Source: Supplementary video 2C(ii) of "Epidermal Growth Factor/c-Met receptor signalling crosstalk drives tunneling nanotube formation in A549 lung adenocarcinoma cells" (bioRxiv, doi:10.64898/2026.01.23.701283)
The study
The authors treat A549 human lung adenocarcinoma cells with the growth factors EGF, HGF or both, and study tunneling nanotubes (TNTs), which are thin cytoplasmic connections between cells. They use inhibitors to test the roles of the EGF and c-Met receptors and downstream pathways.

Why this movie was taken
It is part of the basic characterisation of TNTs in treated cells. The cells received EGF+HGF (100 ng/ml each) for 24 hours, then LysoTracker Red for 30 minutes. It is a single panel, a live phase contrast image merged with red fluorescence; red marks lysosomes (label "Lysosomes"). The paper calls the thin line joining the upper and lower cells a TNT; the other structures in view are not identified. 20x objective; scale bar 5 µm. The methods give one image every 10 minutes for at least 10 hours, and the text mentions 60 minutes for this example. No clock is printed, and many of the file's 100 frames are repeats (about 39 distinct), so the exact timing is unsure.

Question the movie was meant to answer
Does lysosomal signal appear in the TNT, and if so, does it change position over time, and in what direction?

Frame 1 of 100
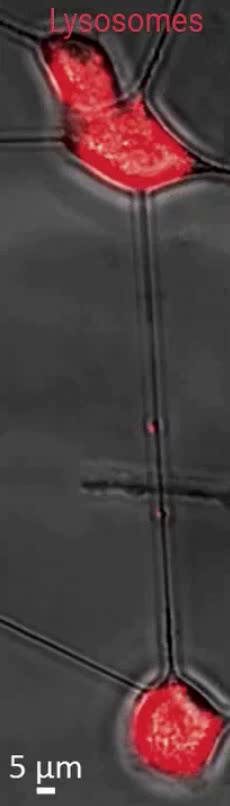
Two groups of A549 lung adenocarcinoma cells, given EGF and HGF for a day, are joined by a tunneling nanotube, a thin membrane-bound extension of cytoplasm. It spans roughly 136 µm by the scale bar, and its straight course suggests it is held under tension between the cell bodies. In other cells such tubes have an actin core, and thicker ones can also contain microtubules, which might carry larger organelles such as lysosomes [PMC13237313]. Which tracks this tube contains is not shown.

LysoTracker is a basic dye that accumulates in acidic compartments: lysosomes, but also late endosomes and, in A549 cells, possibly lamellar bodies, which it labels in alveolar type II cells [PMC3840660]. The cell bodies carry so much label that it saturates into an even fill; the pale granules within them come from the phase contrast image, so individual acidic organelles cannot be seen there or followed in or out. The tube is mostly unlabelled, so its cargo stands out: two separate puncta, one about midway and the other about two-thirds of the way toward the lower cell, some 24 µm apart. Acidic organelles are therefore already within the tube, but one frame cannot reveal which cell they came from or whether they are moving. The test is whether they shift along the tube, and whether both go the same way. Other thin processes leave these cells, but their identity is unknown.

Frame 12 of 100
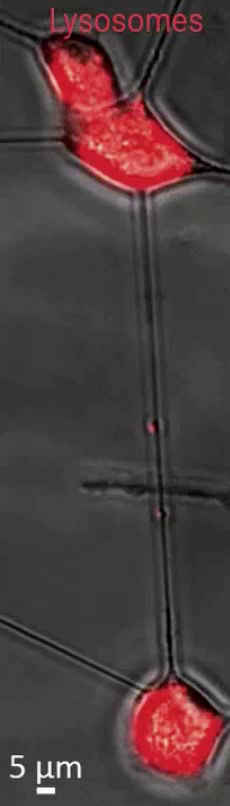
Neither acidic organelle has visibly moved along the nanotube. Both puncta keep their places and their roughly 24 µm spacing, no new LysoTracker signal enters from either cell, and the tube and cell bodies hold their shape.

This is weak evidence that the organelles are stalled. Many of the file's frames are repeats, and even the fine phase contrast granularity of the cell bodies is essentially unchanged, although the granules and organelles of living cells normally shuffle about within seconds to minutes. So this stretch probably shows a single time point held on screen, with little or no biological time passing. If real time did pass, the puncta could be paused between motor-driven runs, tethered, or lodged in a narrow tube. The direction of any transport, and which cell supplied the organelles, remain open.

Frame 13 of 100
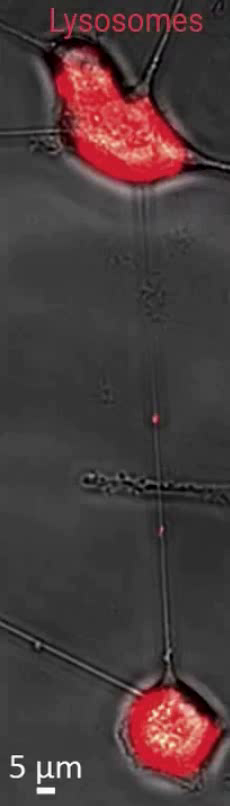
The two acidic organelles have separated along the nanotube, so at least one has moved. Their spacing grew from about 24 to 31 µm: the lower punctum shifted about 5 µm toward the lower cell, while the upper one moved only 2 to 3 µm the other way. The tube lengthened by only a few percent, far too little to explain the gap. The upper shift is close to that of the upper cell's edge, so this organelle may simply have been carried with the tube or the field.

If the puncta are the same two organelles and about 10 minutes passed, the net speed is near 0.01 µm/s, well below typical motor runs, suggesting short runs broken by pauses. Slow drift within the tube is also possible.

The granular interior of the cells and the upper cells' outline changed together, supporting the held time point suspected earlier. The tube's upper stretch fades, probably through refocusing, since it remains traceable near the cell.

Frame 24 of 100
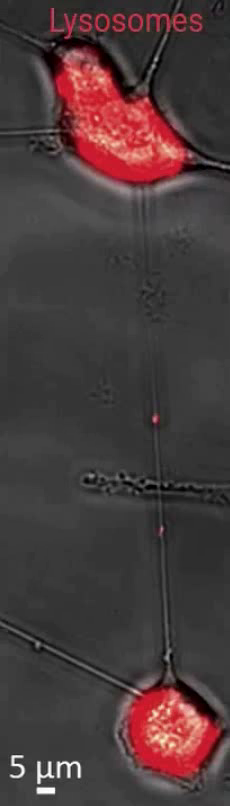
Neither acidic organelle moved along the nanotube: both LysoTracker puncta keep their places and their 31 µm spacing. No new punctum enters from either cell, and the tube, the cell outlines and the phase contrast granules inside the cell bodies are all unchanged.

As in the first stretch, this complete stillness probably means a second time point is being held, so it is not evidence that the organelles paused. The movie so far therefore amounts to two snapshots, one on each side of the jump at frame 13. These give only net displacement: a motor-driven organelle could have run, stopped or reversed many times between them, and the speed estimated earlier is at best an average. The next change will show whether the lower organelle continues toward the lower cell, as sustained directed transport would predict, or wanders back.

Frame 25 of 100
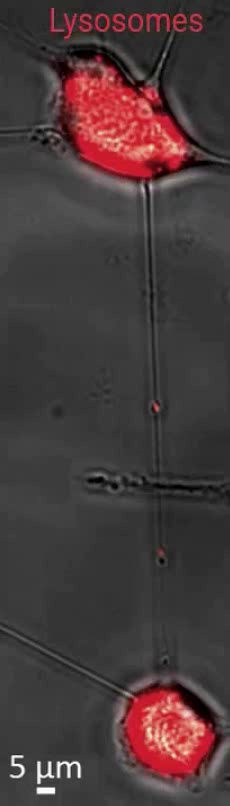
The two acidic organelles are travelling apart along the nanotube, each toward the cell nearer to it. Their gap widened from 31 to about 40 µm: the lower punctum advanced another 6 µm or so toward the lower cell, and the upper one moved about 3 µm toward the upper cell. The tube barely changed length and the debris beside it kept its height along the tube, so neither stretching of the whole tube nor field drift explains this. The upper cell's edge retracted only about 1 µm at the tube's base, so my earlier suggestion that the upper organelle was merely carried along now looks weaker. On its far side, though, the upper cell mass has drawn in its projecting lobe.

The repeated directions favour transport, probably by motors in short runs, although local flow within the tube remains possible. Each punctum now lies at or beside a phase-dark swelling, suggesting that the cargo bulges the membrane. The tube's upper stretch is sharp again while its lower stretch fades, which supports refocusing. The cells' granular interior changed too, so this is probably a third time point.

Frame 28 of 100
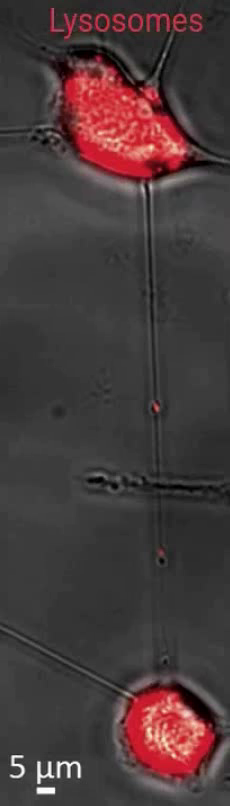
Neither acidic organelle moved: both LysoTracker puncta hold their places and their gap of about 40 µm, and the phase contrast granules inside both cell bodies are unchanged. This is probably the third time point still being held, so it says nothing about whether the organelles paused.

The tube's swellings deserve a second look. The upper punctum lies within its swelling, but the lower one sits about 2 µm to the upper-cell side of a dark bead, and a third bead close to the lower cell carries no visible LysoTracker signal. My suggestion that the labelled cargo bulges the membrane therefore fits the upper organelle better than the lower. The beads could hold other, non-acidic cargo or be local membrane swellings. Alternatively, the lower organelle may have advanced between the fluorescence and phase exposures, which would offset the two signals. If it travels with its bead, the two should shift together at the next change.

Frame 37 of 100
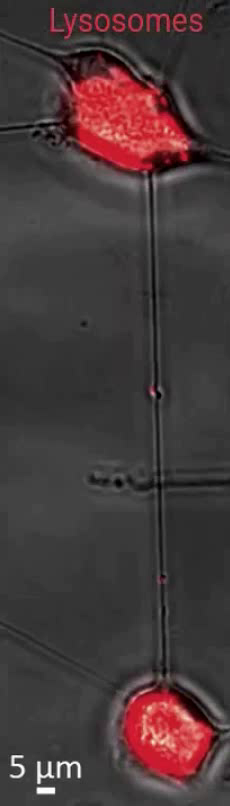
The two acidic organelles keep moving apart along the nanotube, each toward its nearer cell. Their gap grew from 40 to about 52 µm: the lower one advanced about 8 µm and the upper one 4 to 5 µm. The upper cell's edge withdrew only 2 to 3 µm and the tube lengthened by only about 2%, so neither fully accounts for the separation, although part of the upper organelle's shift could be carriage with its cell. The cells' granular interior changed at the same time, so this is probably a fourth time point.

A dark bead also lies farther toward the lower cell and now coincides with the lower organelle, consistent with cargo and bead travelling as one. The upper organelle sits slightly to one side of its bead, so such small offsets may reflect image registration or sequential exposure.

Three similar steps per organelle imply persistent transport rather than wandering. Slow motor runs could do this. So could actin flowing toward each cell, but flow measured in HeLa protrusions is about 1 to 5 µm/min [PMC2518865], faster than the 0.5 to 0.8 µm/min averaged here if the interval is 10 minutes, so it would have to be slow or intermittent. Lysosomal transfer into either cell has not been seen.

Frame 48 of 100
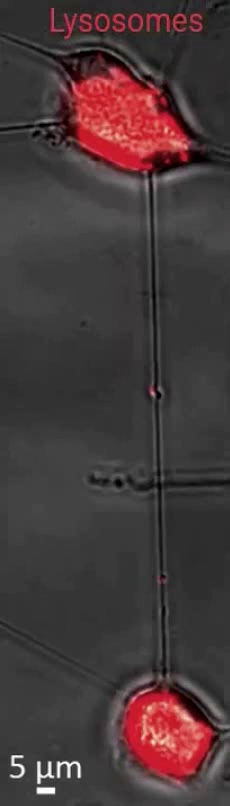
Neither acidic organelle moved along the nanotube: both LysoTracker puncta and their beads hold position, the gap stays at about 52 µm, and the phase contrast granules in both cell bodies are unchanged. This is probably the fourth time point being held, so it is not evidence of a pause in transport.

Each time point seems to last about 12 frames, which leaves roughly four more. The lower organelle is still about 30 µm from the lower cell and has been covering 5 to 8 µm per step, so at that pace it could reach the cell by the end. The upper one has about 60 µm to go at 2 to 5 µm per step and should still be in the tube. Both organelles' steps have lengthened slightly, which a single steady actin flow would not predict, but three steps are too few to separate that from irregular motor runs.

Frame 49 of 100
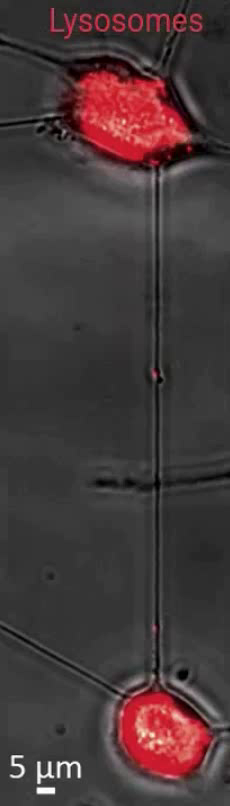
The lower acidic organelle is moving faster toward the lower cell, while the upper one keeps to its earlier pace toward the upper cell. The lower LysoTracker punctum advanced about 14 µm, nearly double its previous step, and the upper one about 5 µm, widening their gap from 52 to about 71 µm. The cell edges at the tube's ends and the tube's length barely changed, so the organelles moved within the tube.

One steady actin flow cannot explain such unequal steps. Motor runs with fewer pauses probably fit better, though locally faster flow remains possible. The lower signal is about as bright as before, which supports its being the same organelle, but it has no clear dark bead beside it, and with such a long jump a different organelle cannot be excluded. The missing bead weakens the idea that cargo and bead travel as one.

About 16 µm from the lower cell, this organelle could arrive within one or two more steps, sooner than I estimated.

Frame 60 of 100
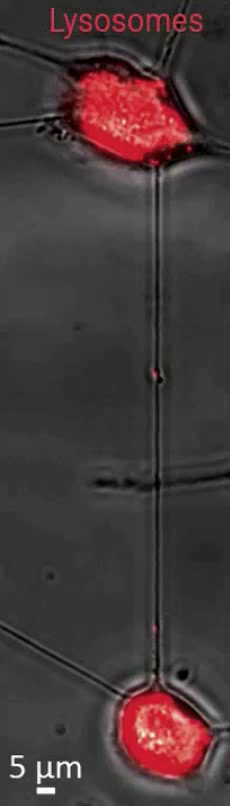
Neither acidic organelle moved along the nanotube: both LysoTracker puncta hold their places and their gap of about 71 µm, and the phase contrast granules in both cell bodies are unchanged. This is probably the fifth time point being held, so the lower organelle cannot be said to have paused short of the lower cell.

The still view cannot settle the lower punctum's identity. Its signal is weaker than the upper organelle's, as it has been from the start, which fits one smaller or less acidic organelle followed throughout, but does not prove it. The tube between it and the lower cell looks finely beaded, perhaps from small unlabelled cargo or uneven membrane.

If the lower organelle does reach the cell, its signal should merge with the heavily labelled cell body. Disappearance at the tube's base would therefore suggest delivery, but would not prove it.

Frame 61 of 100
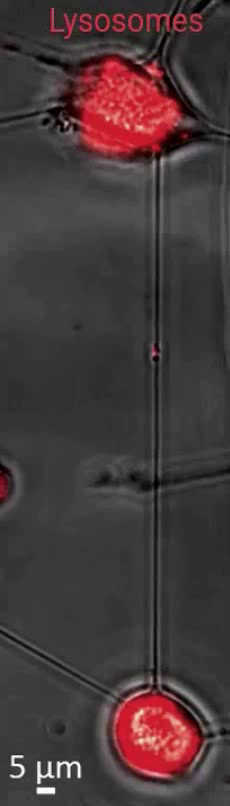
The lower acidic organelle has probably reached the lower cell, although its entry was not seen. Its LysoTracker punctum is gone from the tube, which shows no signal all the way to the cell. It had about 16 µm left after a 14 µm step, so arrival is plausible, and its signal would be lost against the heavily labelled cell body. The upper organelle is as bright as before, so general bleaching or defocus along the tube is an unlikely cause; loss of acidity or local defocus could still hide the lower one. A return to the upper organelle's position seems less likely.

The upper organelle advanced about 6 µm toward the upper cell, with a dark bead still about 2 µm behind it, consistent with bead and cargo travelling together here. That cell's edge withdrew 3 to 4 µm, however, so net approach was less than half the shift, and some carriage with the tube is possible.

The lower cell has become rounder, perhaps by losing adhesion or preparing to divide, yet the tube stays attached and taut. The cells' granular interior changed too, so this is probably a sixth time point.

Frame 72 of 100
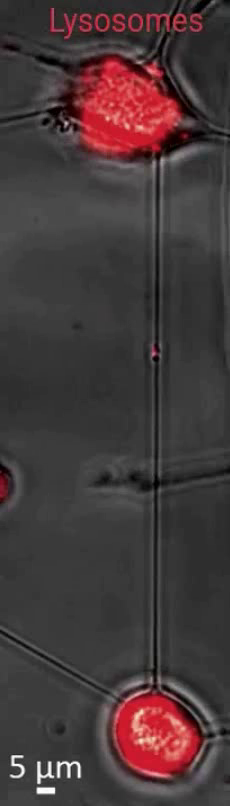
The remaining acidic organelle did not move along the nanotube, and nothing reappeared in the stretch leading to the lower cell. The LysoTracker punctum and its dark bead hold position, and the phase contrast granules in both cell bodies are unchanged. This is probably the sixth time point still being held, so the empty lower stretch is not a second, independent sign that the lower organelle was delivered.

The next change can test two open points. If the lower organelle only lost focus, its punctum could reappear in the tube; continued absence would fit delivery, but also loss of label or acidity. The lower cell is still round, with no elongation or furrow, so division and reduced adhesion both remain possible. The upper organelle is still over 50 µm from the upper cell, so at its recent pace it should remain in the tube to the end of the movie.

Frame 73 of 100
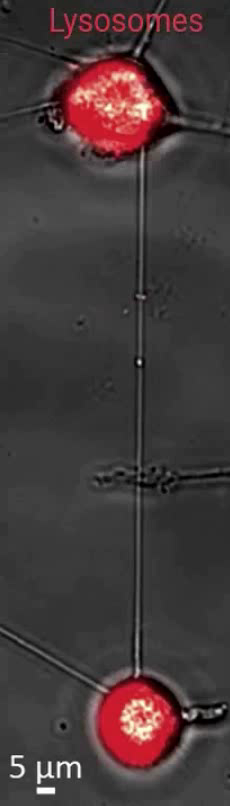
The nanotube has been carried sideways with its two cells and stays straight, so it is probably taut and free of the substrate. It moved about 4 to 5 µm across debris that kept its place, its length changing only 1 to 2%. The tube's phase contrast has inverted from dark to light while debris sharpened, so the focal plane changed, and the tube probably lies at a different height from the debris.

That refocusing makes the upper organelle hard to follow. Two small beads about 18 µm apart replace the labelled punctum and its dark bead, and LysoTracker in the tube is now barely detectable, with at most a trace at the upper bead. The lower bead lies about 1 µm from where the dark bead was, so the two may have parted: the bead stayed, and the organelle advanced about 15 µm, about 2.5 times its previous step. If the organelle is instead the lower bead, it slipped back about 3 µm, and the upper bead could be newly visible, unlabelled cargo.

No punctum reappears toward the lower cell, but given the focus change this hardly strengthens the case for delivery. That cell remains round and unfurrowed, and the upper cell is rounder too, which favours weaker adhesion over division.

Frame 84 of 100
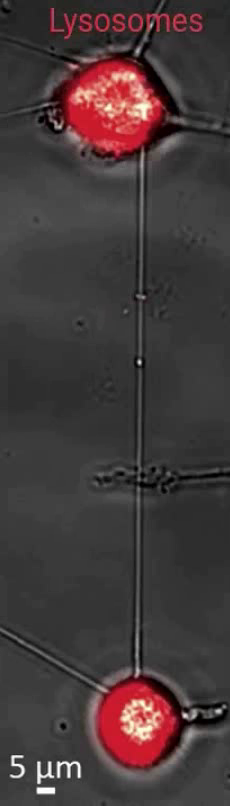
Neither bead in the nanotube moved, and no LysoTracker signal entered the tube from either cell. The phase contrast granules in both cell bodies and the cells' rounded outlines are also unchanged, so this is probably the seventh time point being held, and it says nothing about whether transport paused.

The faint LysoTracker trace stays at the bead nearer the upper cell, while the other bead shows none. That makes the upper bead the better candidate for the remaining acidic organelle, but a signal repeated in a held image is not independent confirmation, and its weakness could reflect defocus, bleaching or loss of acidity. If this is the organelle, it still has about 40 µm to go, so it should remain in the tube at the next change and lie closer to the upper cell. If both beads shift together instead, movement of the tube itself would become more likely.

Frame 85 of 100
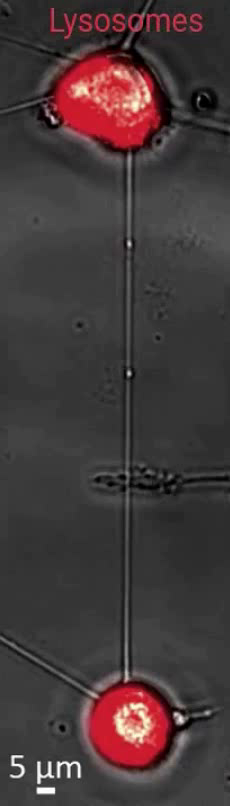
The bead nearer the upper cell has made a second long move toward that cell, about 15 µm, leaving some 26 µm to go. The other bead moved only about 3 µm, toward the lower cell, doubling their gap to about 36 µm. The tube again swung sideways with its cells but barely changed length, so carriage of the whole tube cannot explain the separation.

Only a trace of LysoTracker remains at the upper bead, at most, but a second step of the same size and direction strengthens its claim to be the upper organelle. If so, both organelles sped up as they neared a cell. Dynein moving along microtubules anchored in each cell could produce this outward transport, though inward flow that is faster near each cell would also fit.

The upper cell now tapers to the tube's base, consistent with tension. In the rounded lower cell the bright granules are gathered in a compact central ring in phase contrast; the LysoTracker fill there is too saturated to show whether these are acidic organelles. Delivery to the upper cell has not been seen.

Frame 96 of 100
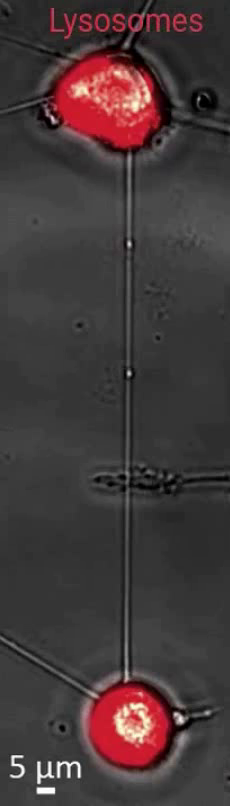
Neither bead moved along the nanotube, and no acidic organelle entered it from either cell or left it. The beads keep their gap of about 36 µm, and the phase contrast granules in both cells, including the central ring in the lower one, are unchanged. This is probably the eighth time point being held, so the stillness is not a pause in transport.

The LysoTracker trace at the upper bead is a barely detectable fringe beside it rather than a distinct punctum, so the bead's acidity, and its identity as the upper organelle, rest mainly on its consistent path.

The well-supported result remains the early one: two clearly labelled organelles moved apart over several time points, each toward its nearer cell, so the tube carried cargo both ways. Neither cell has been seen receiving an organelle, and their cells of origin are unknown. If one more time point follows, a further 15 µm step would leave the upper bead about 11 µm short of the upper cell.

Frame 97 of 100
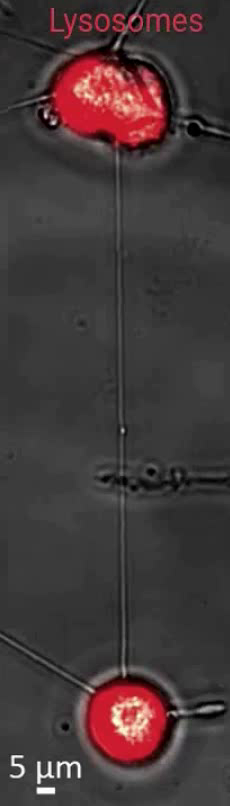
The nanotube still seems to carry cargo, but the upper organelle's delivery remains unproven. No distinct bead lies about 11 µm from the upper cell, where another 15 µm step would have put it. Only a faint, unlabelled thickening remains, within a few micrometres of its last position, so it may have stalled and defocused. It could instead have covered the remaining 26 µm and merged with the labelled cell body, but that needs a much longer step.

The other bead, with no LysoTracker signal, moved about 16 µm toward the lower cell after only 3 µm before, if it is the same bead. The tube barely changed length, so stretching cannot explain this; intermittent motor runs fit better than steady flow.

The upper cell has become irregular, with an indentation beside the tube's base and phase-bright granules now lying closer to that margin, suggesting cortical remodelling or renewed spreading. Its rounding was therefore probably not commitment to division. The tube swung with its upper attachment yet stayed straight, so it remains under tension.

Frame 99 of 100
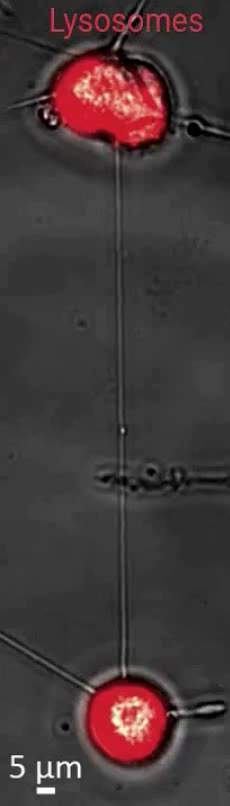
Neither the remaining bead nor any acidic organelle moved along the nanotube. The phase contrast granules in both cells, the upper cell's indentation and the tube's straight course are also unchanged, so this is probably the ninth time point being held. The upper organelle's fate therefore stays unresolved: delivery, stalling out of focus and loss of label all remain possible.

Nine time points span eight intervals, or about 80 minutes at one image every 10 minutes, rather than the 60 minutes mentioned, so my speeds are approximate. Even the longest steps, about 15 µm, average only 0.02 to 0.04 µm/s, which is compatible with motor runs broken by long pauses but does not identify the motor or track.

The movie answers its question best in its first five time points, when two labelled organelles moved in opposite directions within one tube. The later bead movements carry too little LysoTracker to count as lysosome transport with the same confidence, and entry into either cell was never seen.

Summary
A taut nanotube of about 136 µm joins two groups of A549 cells and carries acidic organelles, which LysoTracker labels by accumulating inside them. The file holds about nine time points, changing near frames 13, 25, 36, 49, 61, 73, 85 and 97; at 10 minutes each they span about 80 minutes, though the text mentions 60. LysoTracker saturates into an even fill in the cell bodies, where the visible granules are phase contrast, so only organelles in the tube can be followed.

Two labelled organelles are already in the tube at frame 1. Through frame 49 (about 40 minutes) they move apart, each toward its nearer cell, widening their gap from 24 to 71 µm while the tube lengthens only about 7%. Motor runs broken by pauses could do this, as could local actin flow; neither tracks nor motors are shown.

At frame 61 the lower organelle disappears about 16 µm short of the lower cell's edge at its last sighting, while the upper one stays bright, so delivery is plausible but unseen. From frame 73 LysoTracker in the tube is barely detectable, and the upper organelle's fate is unresolved. The upper cell mass draws in from the first steps and the lower cell rounds from frame 61, yet the tube stays attached.

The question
Lysosomal signal does appear in the nanotube and does change position, in both directions. Frames 1, 13, 25, 37 and 49 show this clearly: the lower punctum advances about 5, 6, 8 and 14 µm toward the lower cell, and the upper one about 2 to 5 µm per step toward the upper cell. The upper cell's edge withdrew meanwhile, so of the upper organelle's 15 µm only about 8 µm brought it closer to that cell; uniform stretching of the tube would move it only about 3 µm. Frame 60 repeats the widest separation. I took the puncta to be the same two organelles throughout; the lower one's steady brightness supports this, but its long jump at frame 49 is the least certain link.

The movie therefore answers presence and direction clearly, but transfer only partly. Origin in, and entry into, either cell were not seen, later bead movements carry too little label, and LysoTracker also marks other acidic compartments.

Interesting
First, the organelles diverge, and the lower one's step nearly doubles at frame 49, nearer its cell. This could mean oppositely oriented microtubules overlapping in the tube, with dynein pulling toward each cell, or inward actin flow from both ends. In neuronal cells one apparent tube can be a bundle of thinner tubes with opposite actin polarity, allowing exchange both ways [PMC13237313]; this movie cannot resolve that. Confidence is high for divergence and low for mechanism. Imaging every second with tubulin and actin labels, plus dynein or actin inhibitors, would separate these.

Second, some beads carry no clear LysoTracker signal. One sits where the upper organelle's companion bead had been when two separate beads appear at frame 73, and a bead moves about 16 µm toward the lower cell at frame 97. The tube may carry other cargo beside acidic organelles, or the organelles may lose acidity or dye. Confidence is low, because focus changed. LAMP1, mitochondrial and membrane markers with z-stacks would test this.

Third, both cells draw in or round up, while the tube swings with its cells yet stays straight. Rounding may reflect weaker adhesion and leave the tube suspended under tension. Confidence is moderate for tension, low for cause. Laser cutting would test tension; adhesion and DNA markers would separate detachment, mitosis and death.

